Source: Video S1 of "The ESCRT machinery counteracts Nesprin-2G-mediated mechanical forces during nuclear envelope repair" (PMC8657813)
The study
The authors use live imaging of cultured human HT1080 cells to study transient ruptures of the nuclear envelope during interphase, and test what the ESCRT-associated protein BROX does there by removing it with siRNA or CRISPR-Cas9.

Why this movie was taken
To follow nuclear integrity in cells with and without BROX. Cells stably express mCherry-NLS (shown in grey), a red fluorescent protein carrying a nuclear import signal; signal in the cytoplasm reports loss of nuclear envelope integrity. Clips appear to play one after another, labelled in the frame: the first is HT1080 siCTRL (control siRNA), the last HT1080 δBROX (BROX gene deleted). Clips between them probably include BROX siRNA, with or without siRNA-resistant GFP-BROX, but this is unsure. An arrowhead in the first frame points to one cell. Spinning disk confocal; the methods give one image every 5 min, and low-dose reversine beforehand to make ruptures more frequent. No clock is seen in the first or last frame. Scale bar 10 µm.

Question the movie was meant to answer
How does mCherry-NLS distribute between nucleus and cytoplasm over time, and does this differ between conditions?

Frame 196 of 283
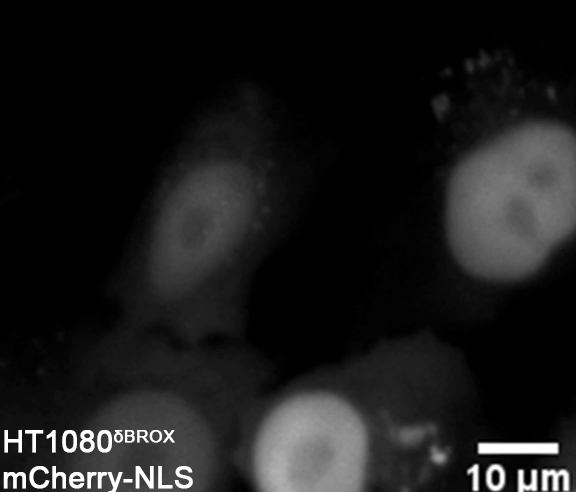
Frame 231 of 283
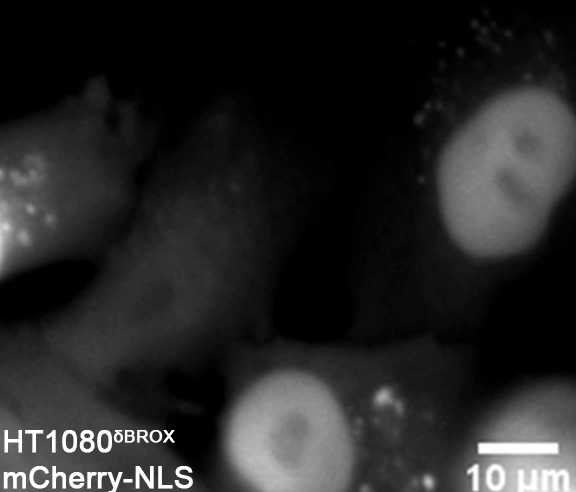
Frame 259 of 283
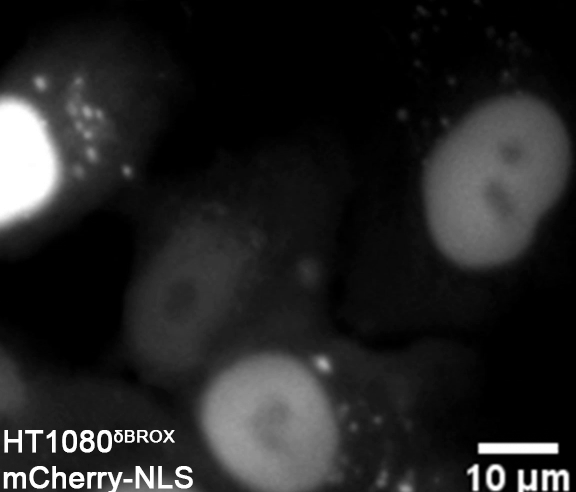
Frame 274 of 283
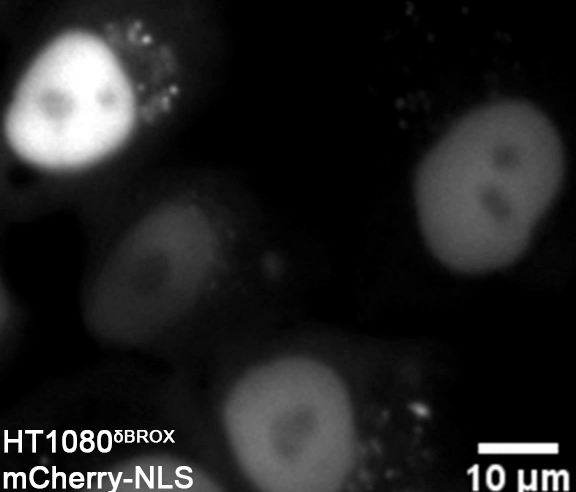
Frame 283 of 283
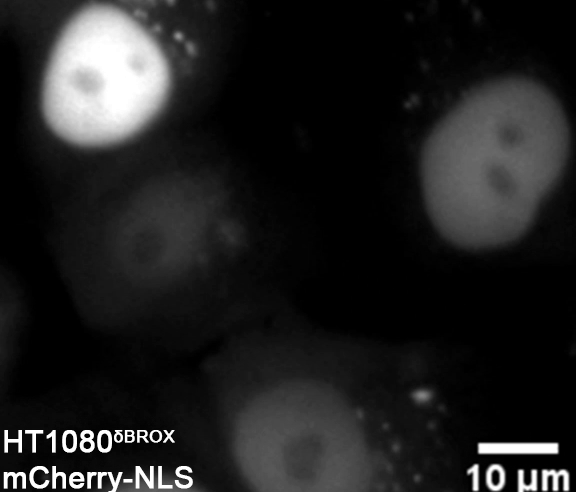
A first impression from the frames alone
One BROX-deleted nucleus shows both fast and very slow recovery. Seen: full losses at frames 174 and 228 take about 13 and 24 images to give a clear edge, while the partial leak at frame 204, between them, is reversed in two or three images. The same cell, genotype and import machinery give both outcomes, which argues against permanently slow import as the main reason for delay. Inference: BROX may matter mainly for large holes or high tension, while small holes close without it. A slower second full recovery could also mean repair capacity is depleted.

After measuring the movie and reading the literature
Partial leak recovers faster than full leaks
In one cell lacking BROX, the nucleus refilled within about 15 minutes after one partial leak but took about 40 minutes to look separate again after each of two complete leaks; a neighbouring BROX-deleted nucleus recovered slowly from a partial leak, so the movie does not show that BROX acts only on large holes.

What is missing comes first: hole size, membrane closure and tension were not imaged, and there is no BROX-intact nucleus with a matched leak. Whether BROX acts mainly on large holes is therefore untested here.

What is seen is one BROX-deleted nucleus losing its imported red protein several times. Two of two full losses with follow-up were slow; the single partial leak was fast. Two of every five frames are copies, so the '13' and '24' images mean about 40 and 70 minutes. The first full loss stayed mixed for 20 minutes and reached a nucleus-to-cytoplasm ratio of about 3.2 at 45 minutes. The partial leak at frame 204 never lost its edge (ratio 2.0) and regained its nuclear intensity within 15 minutes. The third event reached a ratio of about 2 at 35-40 minutes, much as the first did, then hovered there for a long time. It is not clearly slower than the first. The intact neighbour is unchanged across 203-204, so focus does not explain the partial leak.

Several results count against a simple rule. A second BROX-deleted nucleus, at the bottom, leaked partially and needed about 35 minutes to return, so only one of two partial leaks was fast. From a matched start, nuclear intensity rose nearly three times faster after the partial leak, but the ratio rose equally fast (0.051 and 0.058 per minute). The third event's intensity half-rise was only 10 minutes, on a noisy trace. The nucleus dimmed again after the partial recovery, which may be shape or a slow leak. Late ratios range from 2 to 3.3 depending on how cytoplasm is estimated.

The simplest account is that a full loss means a longer opening and more protein to bring back. A hole that closes between two images can only give a partial loss, so leak size and closure time cannot be treated as independent. Continued small leaks may add to the slow recoveries; that is inference.

Fig 1 and Fig S1, the figures linked to this video, show the spread of recovery times and one of three single siBROX cells with two dips. The passages read do not relate leak size to recovery. Robijns 2016, opened in part, did so in lamin-deficient mouse cells, with fast and slow classes and slower recovery in repeatedly rupturing nuclei. What remains new is only the example within one BROX-deleted nucleus. None of three other movies opened could test it. Graded laser holes with and without BROX would decide.

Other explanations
1. BROX needed mainly for large or tense holes (about 10%). For: 1 of 1 partial leak in the marked BROX-deleted nucleus recovered fast. Against: 1 of 2 partial leaks in the clip was slow; hole size and tension unmeasured; no leak-matched BROX-intact cell.
2. Repair capacity falls with repeated rupture (about 8%). For: event 3 keeps a low N/C for most of its course. Against: N/C about 2 is reached at about the same time in events 1 and 3, N/C later reaches 2.7-3.3 by the median ring, and event 2, already a repeat, recovered fast.
3. Continuing small leaks or incomplete sealing (about 12%; may act together with the best explanation). For: flat N and falling N/C at 241-269, decline at 213-221, further drop at 281. Against: geometry and neighbours disturb N/C in these frames.
4. Frame 204 is a focus or shape change (about 5%). For: the lower cell edge pulls in at that frame. Against: nucleus and nucleolus fall while cytoplasm rises, and the reference nucleus is unchanged.

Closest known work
PMC4962089 (Robijns 2016; passages opened) is the nearest. Same: NLS reporter, spontaneous and repeated ruptures. In Lmna-knockout MEFs: fast (13 min) and slow (67 min) half-times, half-time scaling with the intensity drop (R2 0.519), steeper initial slope in the fast group, slower recovery in repeatedly rupturing nuclei. In HT1080 LMNA knockout: CHMP4B knockdown lengthens half-time. Left as new: only that successive events of different size and speed are seen in one BROX-deleted nucleus.
PMC8657813 (source; opened): BROX loss delays recovery on average; one two-dip siBROX trace.
PMC4833568: tried, not available. PMC11445188, PMC9617480, PMC13762749: search openings only, not opened.

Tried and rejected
Frame counts as time: rejected, 40% of frames are repeats. Single-direction cytoplasm patches: unstable, replaced by an elliptical ring, still noisy late. 'Second full recovery slower': not upheld. 'Event 3 never regains a ratio of 3': dropped, a check shows 3.3 at frame 274 by one cytoplasm estimate. '2.5 times faster after a partial leak' as a general statement: narrowed to nuclear intensity, since the ratio slopes match. The bottom nucleus was measured with an interpolated circle; dimming at 188 is also visible by eye. Two scripts failed.

